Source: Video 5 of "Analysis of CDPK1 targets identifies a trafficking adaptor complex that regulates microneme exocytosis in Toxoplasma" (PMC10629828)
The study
The authors look for proteins phosphorylated through the calcium-dependent kinase CDPK1 in the parasite Toxoplasma gondii, and test whether CDPK1 and one target, HOOK, affect micronemes (secretory organelles).

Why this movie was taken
It belongs to the control set for an auxin-depletion experiment. Parasites of the TIR1 parental strain, with no degron on HOOK, were grown in human foreskin fibroblasts and filmed live inside the host cell, where several parasites share a vacuole. They carry the microneme membrane protein CLAMP tagged at its own gene with mNeonGreen. They were pre-treated with vehicle instead of auxin, then given 500 µM zaprinast, a phosphodiesterase inhibitor used to raise parasite calcium. The paper gives addition at 30 s or 1 min of imaging, without saying which applies here. Single panel, mNeonGreen fluorescence only, shown in false colour (dark purple low, yellow high); the host cell is unlabelled. The printed clock runs from 0 to 132 s, with distinct images about 3 s apart. Scale bar 5 µm.

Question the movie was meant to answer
Does the distribution of CLAMP-mNeonGreen within the parasites change after zaprinast, and if so when and where?

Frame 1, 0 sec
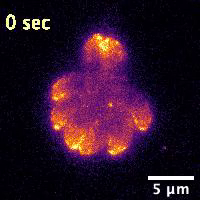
These are *Toxoplasma* tachyzoites sharing a vacuole inside an unlabelled fibroblast, probably as a rosette, with apical ends outward and basal ends toward a common centre. CLAMP-mNeonGreen marks the microneme membrane. Micronemes carry the adhesins and perforin the parasite needs to glide, leave and invade, and in resting parasites they are known to sit mostly in the apical third, beneath the plasma membrane. In other work, blocking phosphodiesterase raises cGMP, which activates PKG and releases calcium; calcium then activates CDPK1. HOOK, a CDPK1 target, belongs to a family of adaptors that link cargo to microtubule motors. These control parasites keep HOOK, so the test is whether a calcium rise makes micronemes gather at the apical tip.

By the stated schedule, zaprinast has not yet been added, so this is the baseline. CLAMP is already polarised: about six patches fill the outward ends of the parasites, while the centre of the rosette is dim. Within each patch the label spreads over 2–3 µm with uneven brighter clusters, some at the outer edge, so the micronemes are apically biased but not collected at one point. Those bright clusters must be discounted before calling later foci a response. The lone central spot is ambiguous, perhaps a stray microneme cluster or material in the residual body.

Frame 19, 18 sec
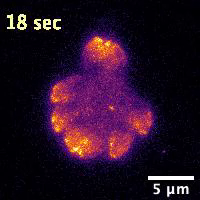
The parasites are still at rest: zaprinast is not due until 30 s at the earliest, and CLAMP stays in the same broad apical patches, with no parasite gathering it into a single tip focus. What changes is the fine pattern inside the patches. In the two parasites at the lower right of the rosette, the bright clusters at the outer edge have faded into more even label, while the brightest neighbouring patch keeps its cluster. Micronemes may be shifting locally beneath the membrane, but a small change of focus would do the same, because the whole vacuole and a speck outside it moved together by about 0.3 µm. The overall dimming of about 14% matches the loss in a sister vacuole given only DMSO, so it is mostly bleaching and not evidence of secretion.

The central spot persists and moves with the vacuole, so it is a real structure, though its identity remains open. This interval sets the noise level: bright clusters can fade within seconds without stimulation, so a response must be a sustained apical focus shared by several parasites.

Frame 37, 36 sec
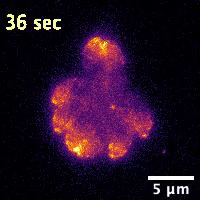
The parasites still hold CLAMP in broad apical caps, and their local reshaping cannot yet be credited to zaprinast. In the lower-right parasite the label retreats toward the outer end, shortening the bright patch from about 3 to 2 µm, but this starts by 24 s. The brightest neighbour condenses its existing outer-edge cluster into a denser spot, and the rightmost parasite gains a small spot at its outer tip by 36 s, even as its dimmer label extends inward. The top parasite keeps a broad cap. A sister vacuole given only DMSO also keeps broad, uneven caps, so these small, unshared changes could be resting microneme movement or parasites rolling through the focal plane.

The overall signal, which had been falling steadily, steps up by about 4% at 30 s. The same step occurs at 30 s in sister vacuoles, including one given only DMSO, so it probably marks liquid being added rather than a parasite response. That would place zaprinast between 24 and 30 s, only 6–12 s ago. The tip spots now need to persist and spread to other parasites to count as a response.

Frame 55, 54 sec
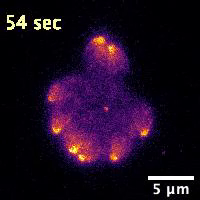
The parasites now gather CLAMP at their apical tips, the shared response the baseline lacked. At 42 s the patches are still broad; by 48 s compact foci, about 1 µm across, mark most outer ends, and they persist at 54 s as the label behind them dims. The lower-right parasite sharpens its focus later, and the upper-left one shows only a weak tip. Several differently oriented parasites changing within about 6 s argues against rolling or focus alone, and is too fast for new synthesis, so existing micronemes have probably moved forward.

Onset before 60 s favours addition at 30 s, a lag of 12–18 s that fits calcium activating CDPK1. HOOK-linked motors carrying micronemes along microtubules are plausible but untested here. Dimming could include bleaching, so secretion is not shown, and no parasite has left.

The top and lower-left patches each resolve into two foci, so my six patches are probably eight parasites. The central spot is not drawn to any tip, favouring residual-body material.

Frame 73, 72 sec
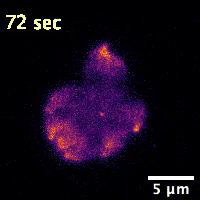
The parasites now begin to move against one another within the vacuole, and their apical foci become uneven rather than spreading back into broad caps. Until 54 s the rosette had drifted almost as one unit; from 60 s its sides shift in different directions, by about 0.3–1 µm by 72 s. The two top parasites draw their tips together until one pointed focus remains at 72 s, while the rightmost parasite keeps its focus. The lower-right parasite loses its compact focus by 60 s, and the lower-left group holds bright spots until 66 s, then shows dimmer, elongated label. Dark gaps open between some parasites.

This fits calcium switching on actomyosin motility, known to precede egress, though none has left. Tilting out of the focal plane probably explains much of the lost focus. The central spot blurs, then resharpens while several tips stay diffuse, so a uniform focus shift is insufficient.

The signal keeps fading, but an unstimulated DMSO vacuole fades at a broadly similar rate, so most of the loss is probably bleaching. Secretion would not be expected to remove CLAMP, because it spans the membrane and is thought to remain on the parasite surface after microneme fusion (PMC10690463).

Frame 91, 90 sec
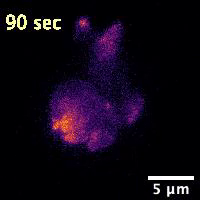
The parasites now appear to start egress, which strengthens the earlier reading of active motility. Until 84 s the rosette mostly holds together, and a top parasite pushes out a narrow tip, perhaps squeezing through an unlabelled barrier. By 90 s an elongated parasite end lies about 2 µm beyond that tip, an advance of roughly 0.3 µm/s. A separate compact CLAMP spot with a faint body behind it lies about 3.5 µm from the same tip, which would need about 0.6 µm/s, within reach of actomyosin gliding. It may be the other top parasite, but I cannot trace it. The vacuole and host membranes are unlabelled, so breaching either is inferred.

The remaining parasites rearrange: the lower-left CLAMP foci crowd into one brighter mass, the rightmost parasite loses its focus, and the central spot shifts about 1 µm opposite to the lower parasite. Overlap and tilt could explain this brightening and dimming without secretion. The compact spot suggests an apical microneme cluster, but the elongated parasite's brightest label lies behind its tip, so movement does not show uniform tip accumulation.

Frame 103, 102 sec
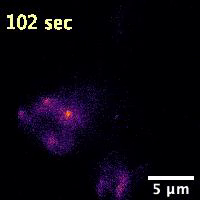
The parasites are now leaving the vacuole and the rosette comes apart, as expected of calcium-driven egress. At 96 s the elongated parasite's label is crossing the field edge, about 4.6 µm beyond its brightest point 6 s earlier if it is the same cell, or nearly 0.8 µm/s; by 102 s it is gone. The compact-spot parasite beside it has disappeared by 96 s. By 102 s the right side of the rosette has emptied and two labelled ends lie below it. If they are the lower and rightmost parasites, they covered about 5–6 µm in 6 s, near 1 µm/s, a typical gliding speed.

The crowded lower-left mass starts to separate by 96 s, and by 102 s four CLAMP foci, each about 1 µm or less within a dim body, remain. Much of the 90 s brightening was therefore overlap. The foci support micronemes staying apically gathered during motility, though end-on views would compact them too; the two lower ends keep elongated label. Secretion remains unproven.

A faint spot, probably the central one, stays behind as its neighbours leave, strengthening the residual-body reading.

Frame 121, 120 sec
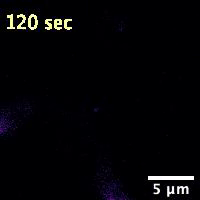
Most parasites have now departed, and the old vacuole site is left almost empty. By 108 s the four-focus group has shifted outward and overlapped into one elongated mass. If its bright CLAMP focus is the same parasite's, it travelled about 5 µm in 6 s, again near gliding speed. By 114 s most of that group has left the field, and so has a faint end seen at the lower right at 108 s, so the steep loss of signal is mostly exit rather than secretion or bleaching.

Movement is uneven. The dim ends left at the field edges advance only about 0.2–0.5 µm from 114 to 120 s, perhaps because those parasites pause, as gliding cells often do. Their CLAMP label fades back toward the former rosette, which fits parasites leaving apical end first with their basal ends trailing, although their tips are now out of view.

The small spot, if the same one, shifts about 2.5 µm toward the departing group by 108 s, then nearly stops. Residual-body material, pulled briefly and left behind, still fits best; a micronemal focus inside a parasite would have gone with it.

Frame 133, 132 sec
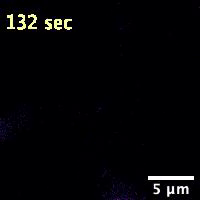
The last two visible parasites creep outward at most, rather than glide. Their trailing ends, below the former rosette and at its left side, each shift by no more than about 1 µm in 12 s, about 0.1 µm/s or less, some tenfold slower than the earlier exits. Part of even that apparent withdrawal is their faint edges fading. A faint speck above the empty site stays put, so stage drift is unlikely. This supports a near-pause, perhaps against host structures.

Their CLAMP signal keeps fading, but the apical ends are out of view. Exit, focus and bleaching can explain that, so it says nothing about secretion. The small spot moves only about 0.4 µm and dims, still fitting residual-body material.

Overall, these HOOK-containing parasites showed CLAMP gathering apically around 48–54 s, some 35–40 s before visible egress. That order suggests microneme relocation preceded exit. It also followed the probable addition of zaprinast by 30 s, while a DMSO-treated sister vacuole kept broad caps, so the relocation fits a response to the drug; calcium itself was not imaged.

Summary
*Toxoplasma* stores adhesins and perforin in micronemes, and known work links rising calcium, through CDPK1, to their release, motility and egress. CLAMP-mNeonGreen shows where the micronemes are. At 0 s the parasites, probably about eight in a rosette, hold CLAMP in broad, uneven patches at their outward ends, with little toward the shared basal centre. Clusters shift locally by 24–36 s, too early and too unevenly to credit to zaprinast. A small step in brightness at 30 s, shared with a DMSO-treated sister vacuole, probably marks liquid being added. By 48–54 s most visible tips carry compact foci about 1 µm across, while label behind them dims. From 60 to 72 s the parasites shift against one another; some keep a focus and others lose it, probably partly by tilting. Egress begins by about 90 s. The rosette breaks apart by 102 s, with some parasites moving near 1 µm/s, and by 114 s most have left the field. Two trailing ends barely move until 132 s. The host and vacuole membranes, calcium and secretion were not imaged.

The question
Yes, in this vacuole: CLAMP shifts from broad apical patches (0 to 42 s) to compact foci at most apical tips by 48–54 s, before visible egress. Between 42 and 54 s the tips go from about 1.4–2 times to 2.1–2.8 times as bright as the label just behind them, in all eight parasites. This fits relocation of existing micronemes. If the 30 s brightness step marks zaprinast addition, the lag is roughly 12–24 s. A DMSO-treated sister vacuole keeps broad patches for 132 s, so imaging alone does not cause the foci. That vacuole also loses about half its signal by 84 s without egress, against about 60% here, so most dimming before exit is probably bleaching; the final darkness is mostly exit. Not every parasite keeps a focus once moving, and tilt and overlap alter the signal. One vehicle-treated vacuole cannot show that HOOK or CDPK1 is required. A HOOK-depleted sister vacuole forms no comparable foci, but neither does an undepleted vacuole of the degron strain, so single examples do not settle it.

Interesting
1. Parasites in one vacuole leave at different times and in different directions (90–114 s). Staggered exit is fairly certain; its cause is not. Individual calcium thresholds, or waiting for a breach, could explain it. Imaging a calcium sensor with a vacuole-membrane marker would separate these.

2. A small CLAMP spot stays near the rosette centre as parasites depart, apparently moving about 2.5 µm before nearly stopping. It may be microneme material in the residual body, which other work shows storing and sorting vesicles of the microneme protein MIC2 on F-actin (PMC6744512); I am moderately confident. Co-labelling residual-body actin and another microneme protein, with photobleaching recovery, would test this.

3. Compact CLAMP foci persist at 102 s, after egress has begun. Parasites may keep a microneme reserve for invading the next cell, or CLAMP may stay at the apical surface after fusion, since it spans the membrane (PMC10690463); confidence is low, because end-on views also compact the label. Volumetric imaging with a soluble microneme cargo and a secretion assay could distinguish these.

